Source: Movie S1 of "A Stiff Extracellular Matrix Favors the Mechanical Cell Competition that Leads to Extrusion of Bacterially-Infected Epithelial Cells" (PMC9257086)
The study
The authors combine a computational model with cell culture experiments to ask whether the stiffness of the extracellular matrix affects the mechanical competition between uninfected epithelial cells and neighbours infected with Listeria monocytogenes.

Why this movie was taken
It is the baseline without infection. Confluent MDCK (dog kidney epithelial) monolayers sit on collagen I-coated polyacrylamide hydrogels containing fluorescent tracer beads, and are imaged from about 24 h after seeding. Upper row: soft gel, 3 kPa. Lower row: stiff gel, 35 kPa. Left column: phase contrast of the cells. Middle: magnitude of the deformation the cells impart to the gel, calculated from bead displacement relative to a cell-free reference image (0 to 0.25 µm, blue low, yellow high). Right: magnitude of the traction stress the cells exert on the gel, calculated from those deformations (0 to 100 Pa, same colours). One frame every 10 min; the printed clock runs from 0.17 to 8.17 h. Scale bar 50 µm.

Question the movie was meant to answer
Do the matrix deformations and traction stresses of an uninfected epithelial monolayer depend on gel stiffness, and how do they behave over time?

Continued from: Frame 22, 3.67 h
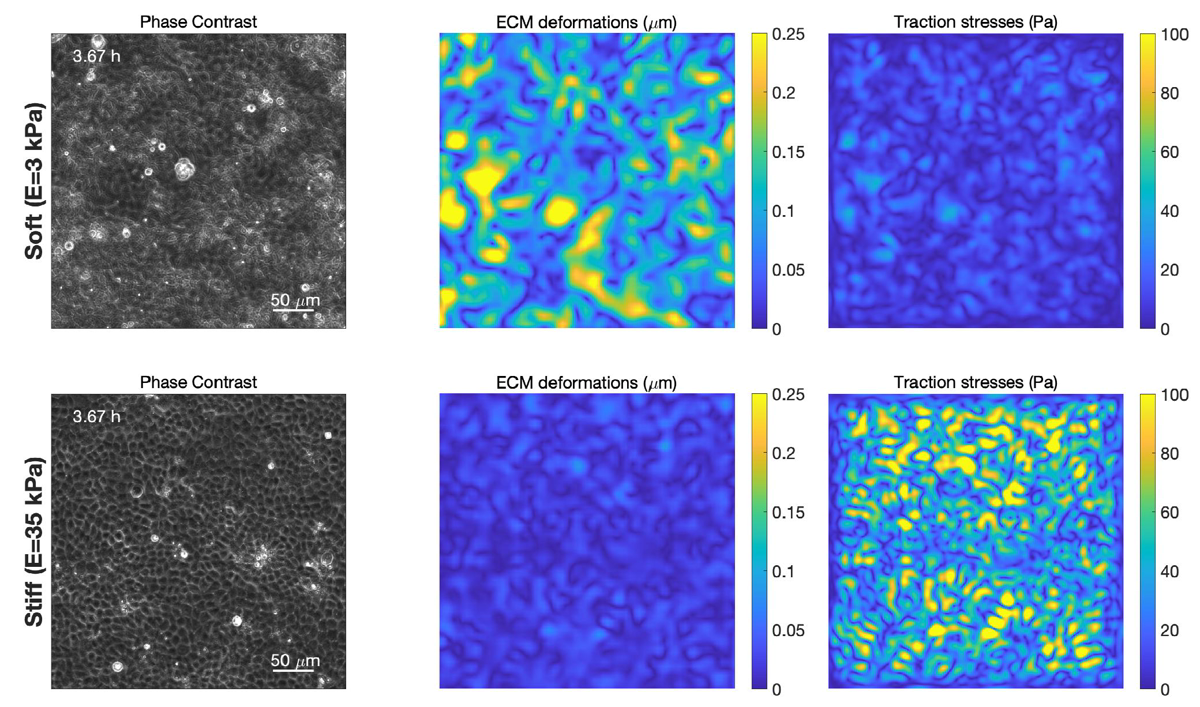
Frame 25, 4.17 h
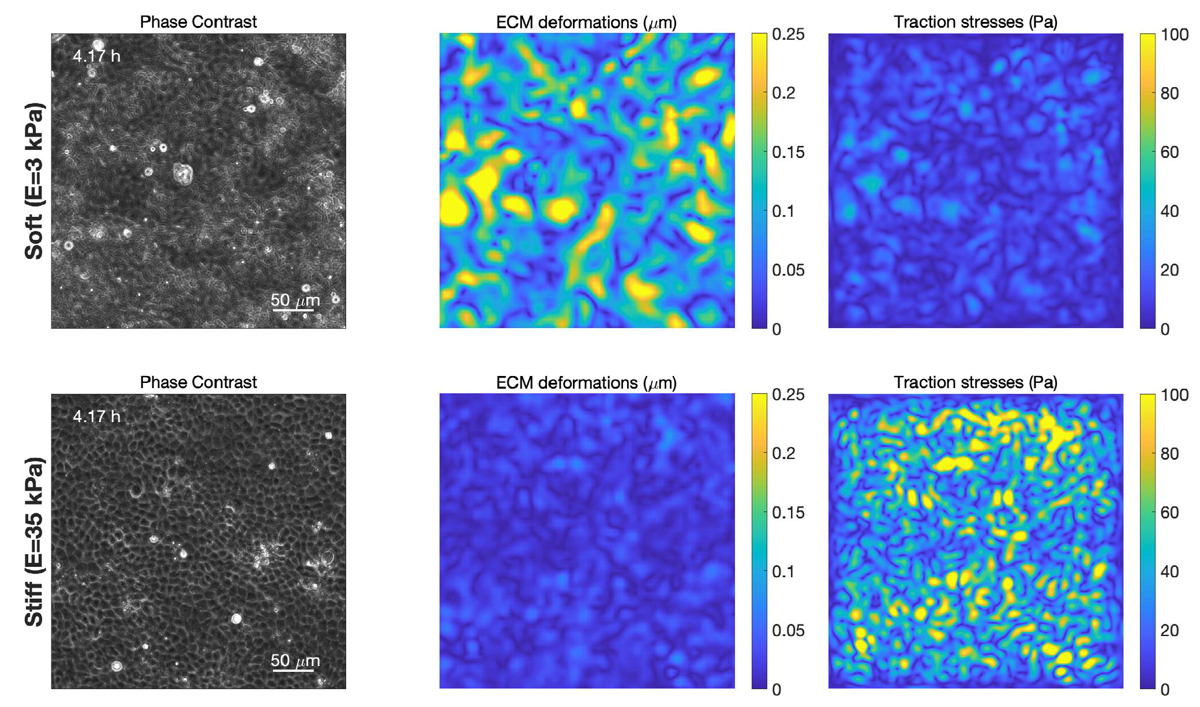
Both sheets keep shifting their pull, and the soft-gel cells reverse the earlier concentration into fewer sites. They hold the mid-left deformation and the compact patch below the centre, but the arc running to the lower right breaks into separate patches by 4.00 h as others strengthen along the right side. Traction stays low, locally near 50 Pa at mid-left. Local force balances are probably resetting independently, with no sheet-wide contraction. Near the top, a cell turns granular at 3.83 h and is a bright round body at the same spot by 4.00 h, with no gap, very probably an extrusion.

On the stiff gel, cells assemble a traction cluster at the upper right from 3.83 h, which enlarges by 4.00 h and joins a broken band along the top by 4.17 h. The upper-middle bar persists, while the lower-middle chain breaks up. Faint deformation rises beneath both the bar and the upper-right cluster make pure tracking noise less likely there. No rounding, division or packing change accompanies the new cluster, so cells probably raise force without visible rearrangement, through myosin activity or adhesion reinforcement.

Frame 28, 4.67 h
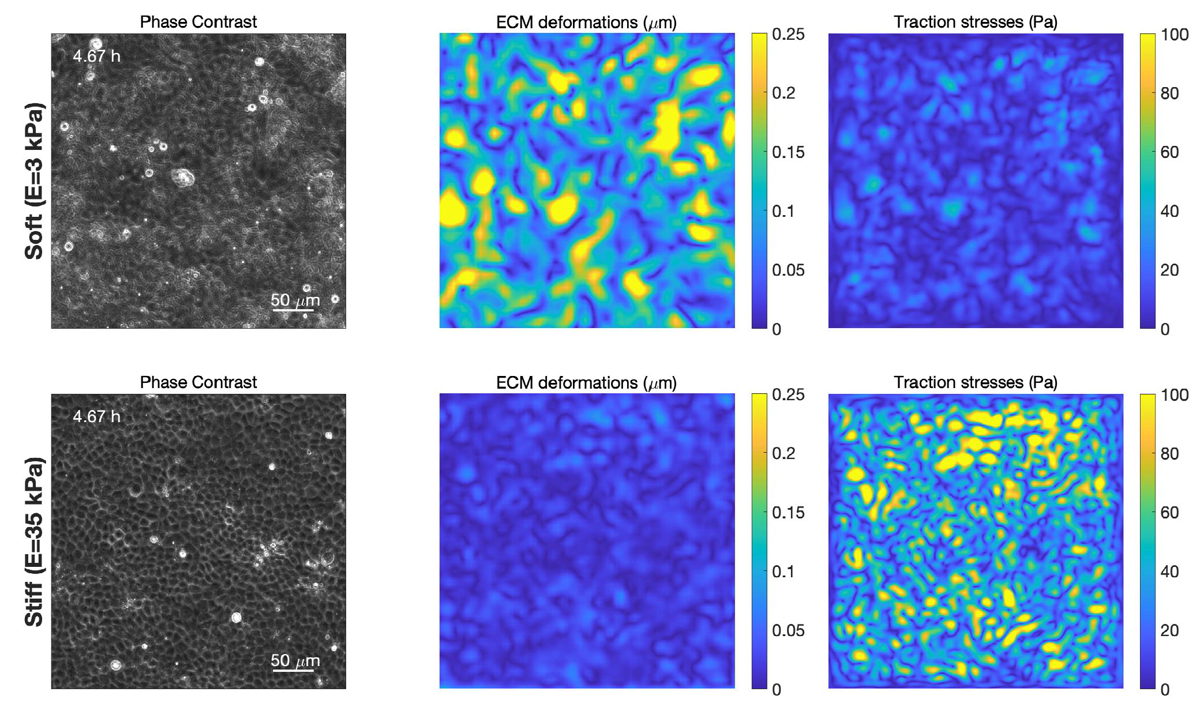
Both sheets keep redistributing their pull at a similar overall level, with pulling regions outlasting the foci inside them. On the stiff gel, cells hold the upper-middle bar throughout, and by 4.67 h foci between it and the top margin have filled in to form a broad cluster near or above 100 Pa. The upper-right cluster fragments from 4.33 h as its underlying deformation fades, and the central foci rearrange and then disperse. A new focus at the upper left lasts from 4.50 h over a faint deformation rise, favouring real pulling there over noise alone.

On the soft gel, cells break the mid-left chain into compact sites, one of which peaks near 60 Pa at 4.33 h, but keep the patch below the centre. Deformation at the upper right becomes a large patch by 4.50 h and persists, although its straight edges and weak traction suggest some tracking error.

Cells keep leaving both sheets without opening gaps. On the stiff gel, borders near the lower-right corner converge at 4.33–4.50 h and a bright body sits there by 4.67 h; on the soft gel a body appears near the left margin at 4.50 h. Neighbours are probably rebalancing contractility and adhesion locally, mostly away from these events.

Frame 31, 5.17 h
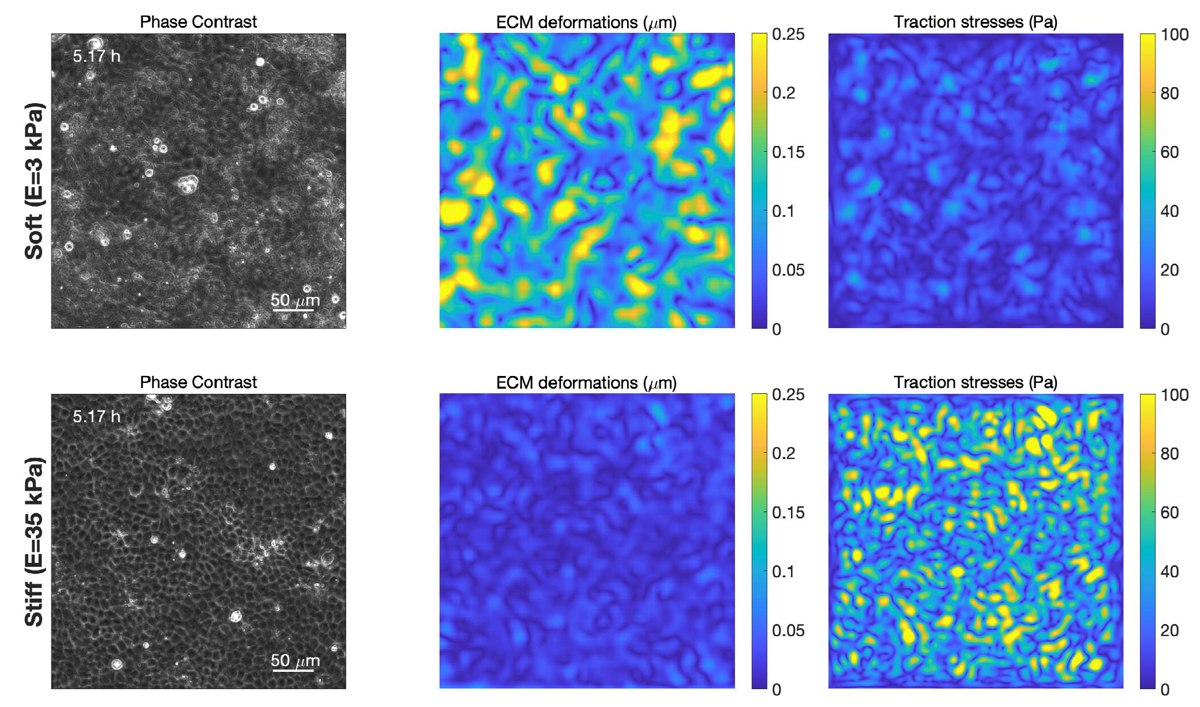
Both sheets keep their level of pull while cells disperse one long-lived region and build others. On the stiff gel, the broad cluster along the top loosens from 4.83 h, and the upper-middle bar, still strong at 5.00 h, shrinks to short pieces by 5.17 h. Meanwhile, foci at the upper right condense into a few large ones above a renewed local deformation rise, and a row of foci forms at the upper left from 5.00 h. That upper-right site faded earlier and has now recovered, so the cells there probably cycle through stronger and weaker contractility or adhesion.

On the soft gel, the cells lose the arc below the centre and shrink the mid-left patches, but strengthen a streak near the upper-left margin. The upper-right patch persists with more irregular edges, making a pure tracking error less likely.

At the stiff gel's top margin a cell is very probably extruded: a border brightens at 4.83 h, borders radiate from one point by 5.00 h, and a bright rounded body rises there by 5.17 h with no gap. Left of the centre, borders also begin to converge on a point, without a body. No traction focus marks either site.

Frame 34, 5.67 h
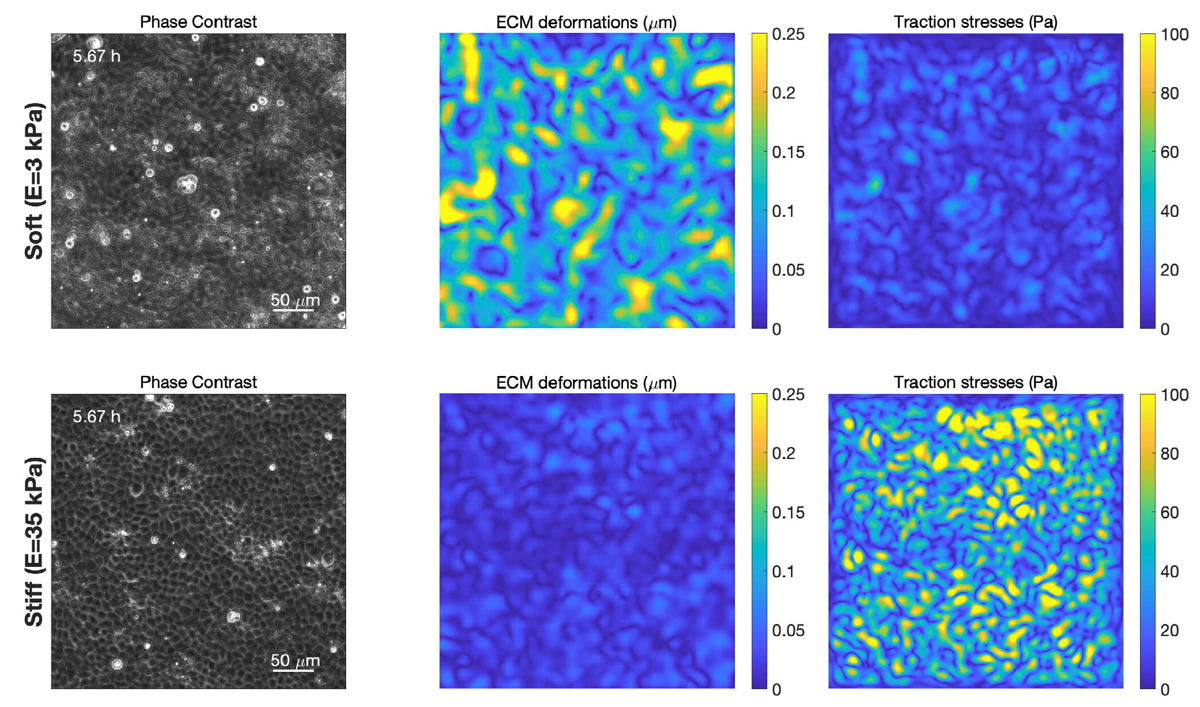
Both sheets keep their level of pull and again rebuild it at sites that had weakened. On the soft gel, cells merge the mid-left patches into a hook by 5.50 h, with traction there reaching about 60 Pa by 5.67 h, and lengthen the diagonal streak below the centre, partly restoring the lost arc. They hold the upper-left streak while releasing the lower-left patch. This supports local cycling of contractility or adhesion, rather than progressive relaxation.

On the stiff gel, cells disperse the upper-left row after 5.50 h. The large upper-right foci break up as their deformation fades, and a band near or above 100 Pa gathers along the top. By 5.67 h, a rosette of foci gathers right of centre, over a faint deformation rise and around a spot where cell borders have brightened. Neighbours pulling around one distorted cell could produce it, but so could one mistracked bead group.

Cells continue to be shed in place. On the soft gel, granular patches at 5.00–5.17 h become bright bodies by 5.33 h in the lower half and by 5.50 h below the clump; on the stiff gel, a small ring rises at the upper left by 5.67 h. Packing stays intact.

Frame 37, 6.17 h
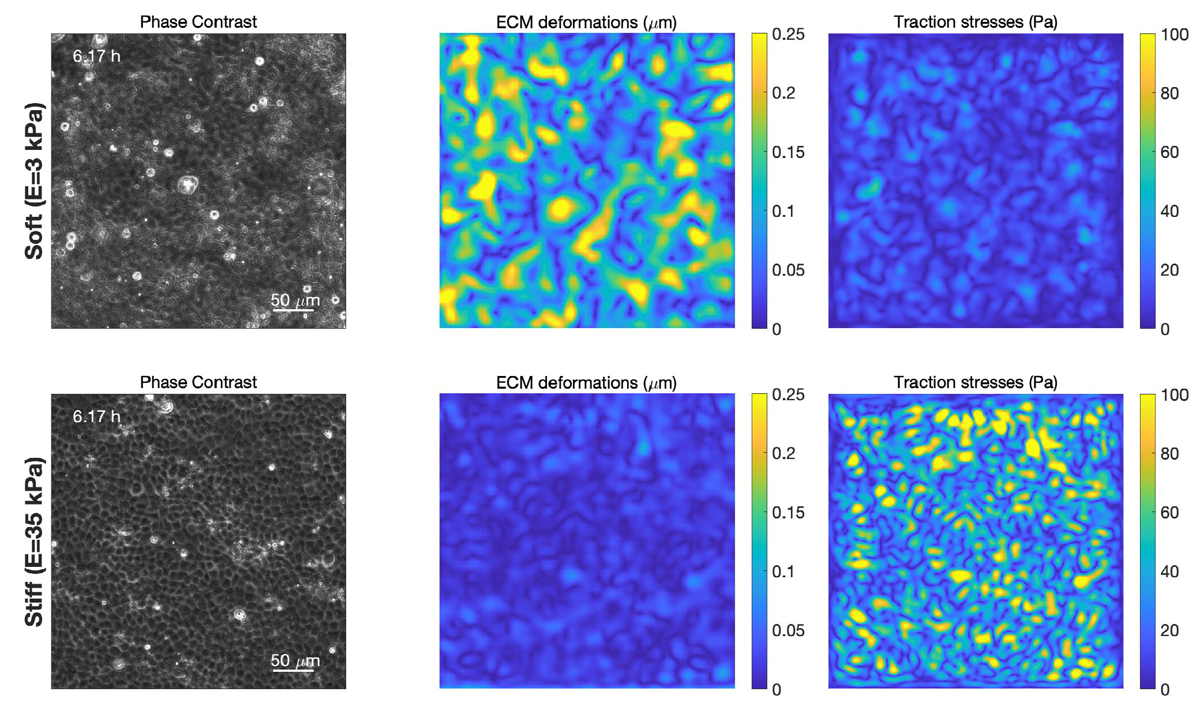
The stiff-gel cells release some pulling sites while keeping others, and foci near or above 100 Pa become sparser across the middle of the sheet. The rosette right of centre shrinks to a few bars by 6.00 h and is gone by 6.17 h as its faint deformation rise fades. It was therefore short-lived, from either brief local pulling or mistracking. The lower-middle foci also disperse, but cells hold a band along the top and a large upper-right focus over a small deformation rise. The area under strong traction falls by about a fifth, no lower than in several earlier frames, so this is ordinary fluctuation and not sheet-wide relaxation.

On the soft gel, cells shrink the mid-left hook to a compact patch by 6.00 h, yet traction there peaks near 75 Pa, the highest so far, before easing to about 60 Pa. They keep the patch below the centre, extend the diagonal streak beside it and break up the upper-left streak as nearby patches strengthen. Force is probably being shared out differently among neighbours.

Both sheets shed cells in place: granular cells swell and brighten in the lower soft-gel sheet by 6.00–6.17 h, and a bright body rises toward the lower left on the stiff gel at 6.17 h. Packing stays intact.

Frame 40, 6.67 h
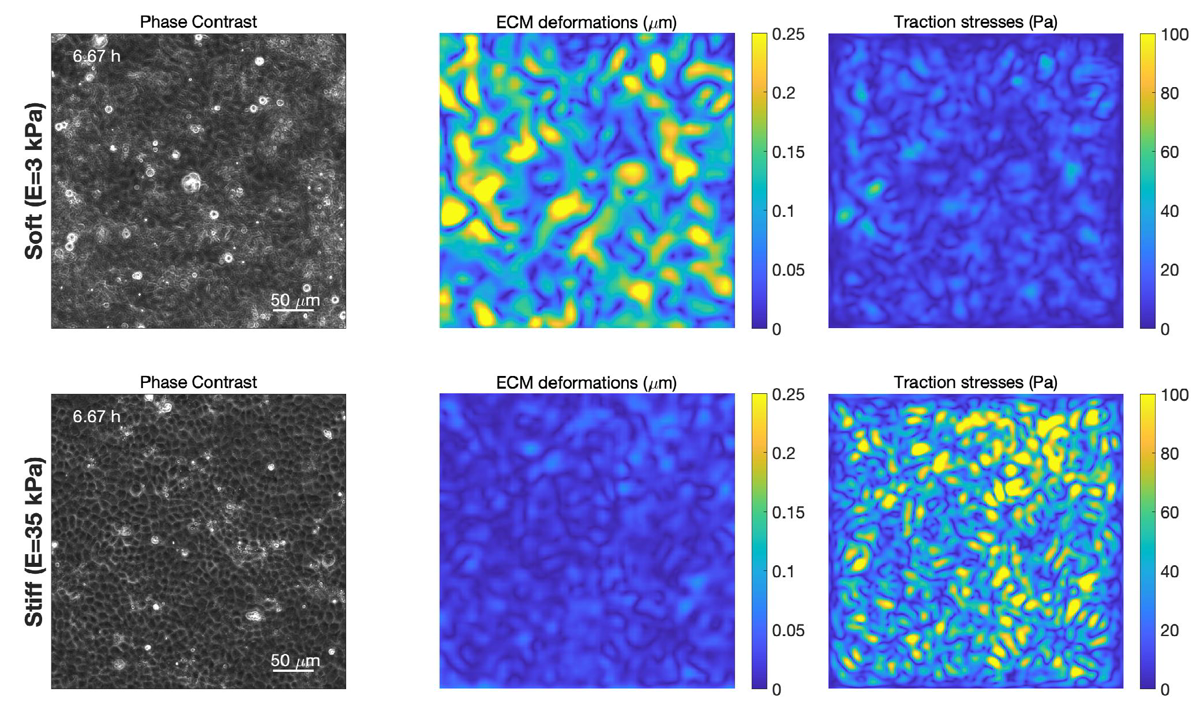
The stiff-gel cells rebuild their pull within half an hour, so the sparser foci at 6.17 h were a temporary dip. At the upper right they gather foci by 6.33 h into a cluster at or above the 100 Pa display limit. It fuses further by 6.50 h over a faint deformation rise, then splits as foci spread toward the centre. A diagonal chain right of centre also forms, then breaks into scattered foci in the lower right. Local contractility or adhesion load has probably recovered, though some foci may be tracking noise.

On the soft gel, cells enlarge the mid-left deformation until 6.50 h; by 6.67 h it is divided by a narrow quiet line, with traction near 70 Pa at the long-standing site and a new site rising to nearly 50 Pa about 50 µm below it. Neighbours pulling in opposite directions would produce such a line, but direction is not mapped. The patch below the centre elongates, and the granular cell in the lower half rounds into a bright body by 6.33 h, completing its exit in place.

The cell shed in the stiff gel's lower right slides about 18 µm over an unmoved sheet, again favouring loose attachment. Right of centre, a small ringed body rises by 6.67 h from the spot where borders had brightened.

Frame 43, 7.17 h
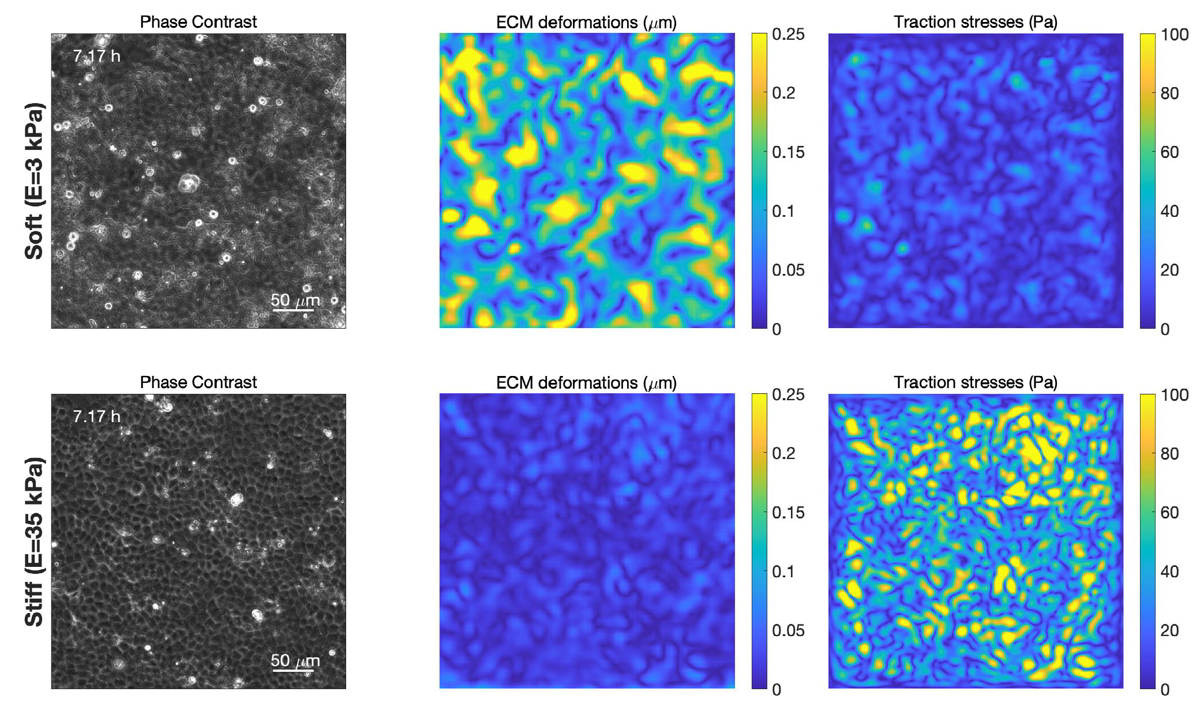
The stiff-gel cells ease their pull briefly and then rebuild it at the upper right, so these dips and recoveries can run within tens of minutes. By 6.83 h foci near or above 100 Pa shrink across much of the sheet. Large foci regather at the upper right by 7.00 h and form a broad cluster by 7.17 h, over a faint deformation rise. A pair of foci just below and right of centre also lasts through both frames. Contractility or adhesion load has probably recovered locally, though frame-to-frame tracking noise may exaggerate the dip.

A cell right of centre is very probably extruded in place: the small ringed body seen at 6.67 h persists amid bright borders at 6.83 h and becomes a large bright body by 7.00 h, with no gap. Foci lay in that area beforehand, so pulling there may belong to the exit or simply precede it. Another body emerges near the lower margin by 7.00 h.

On the soft gel, cells shrink the mid-left patches, but traction stays near 65–70 Pa at the newer, lower site as the older one eases to about 50 Pa. They round up the patch below the centre and strengthen the upper-left streak. Packing stays intact.

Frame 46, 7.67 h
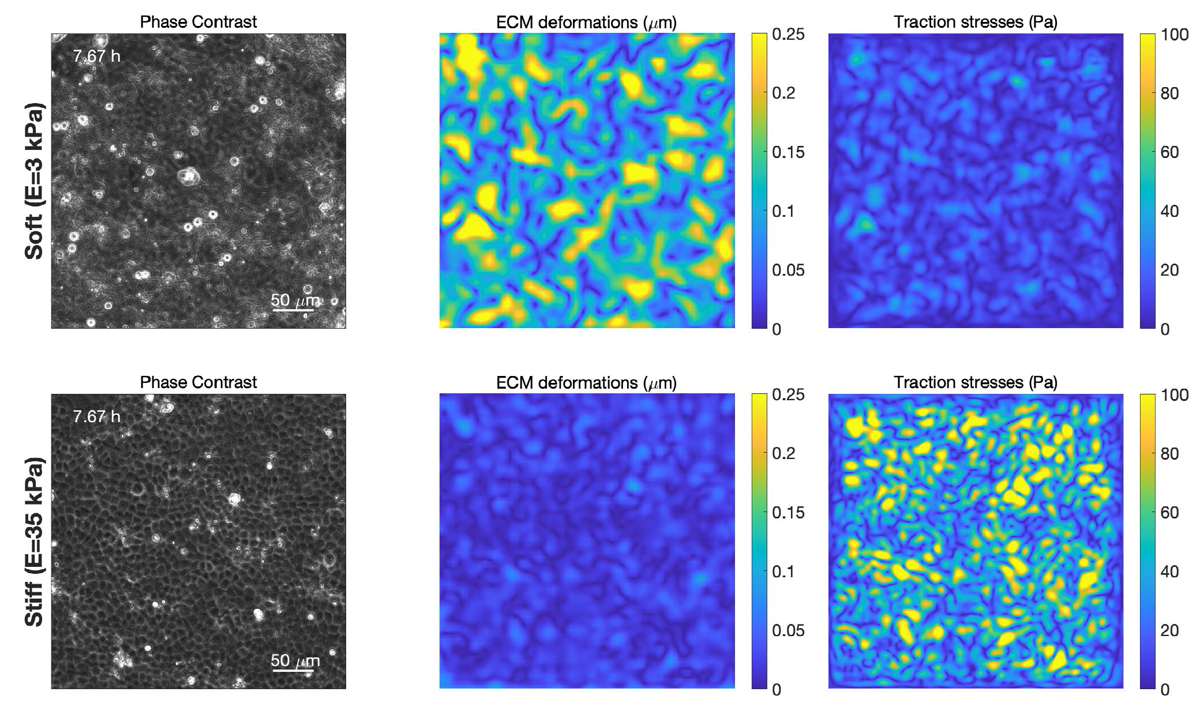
The stiff-gel cells disperse one pulling region and build another within half an hour, again without a sheet-wide rise or fall. By 7.33 h their broad upper-right cluster breaks into scattered foci and the pair below and right of centre fragments. A pair right of centre at 7.50 h becomes a cluster above 100 Pa by 7.67 h, over a faint deformation rise, while an upper-left focus enlarges. The cluster lies almost beneath the cell that was expelled by 7.00 h. Neighbours may still be pulling as they take over its place, but pulling has come and gone in this area before, so fluctuating local contractility or adhesion load would also explain it.

On the soft gel, cells shorten the upper-left streak, shrink the patch below the centre and thicken the diagonal streak beside it. At mid-left, traction at the long-standing site falls below 40 Pa while the newer site beneath it holds near 60 Pa, so pull is shifting between neighbouring groups.

Small bright bodies appear over the soft-gel sheet, two beside existing ones; further shedding, or division of a rounded cell, could explain these pairs. On the stiff gel, a cell toward the lower left breaks into bright fragments at 7.50–7.67 h, as a dying cell would. Packing stays intact.

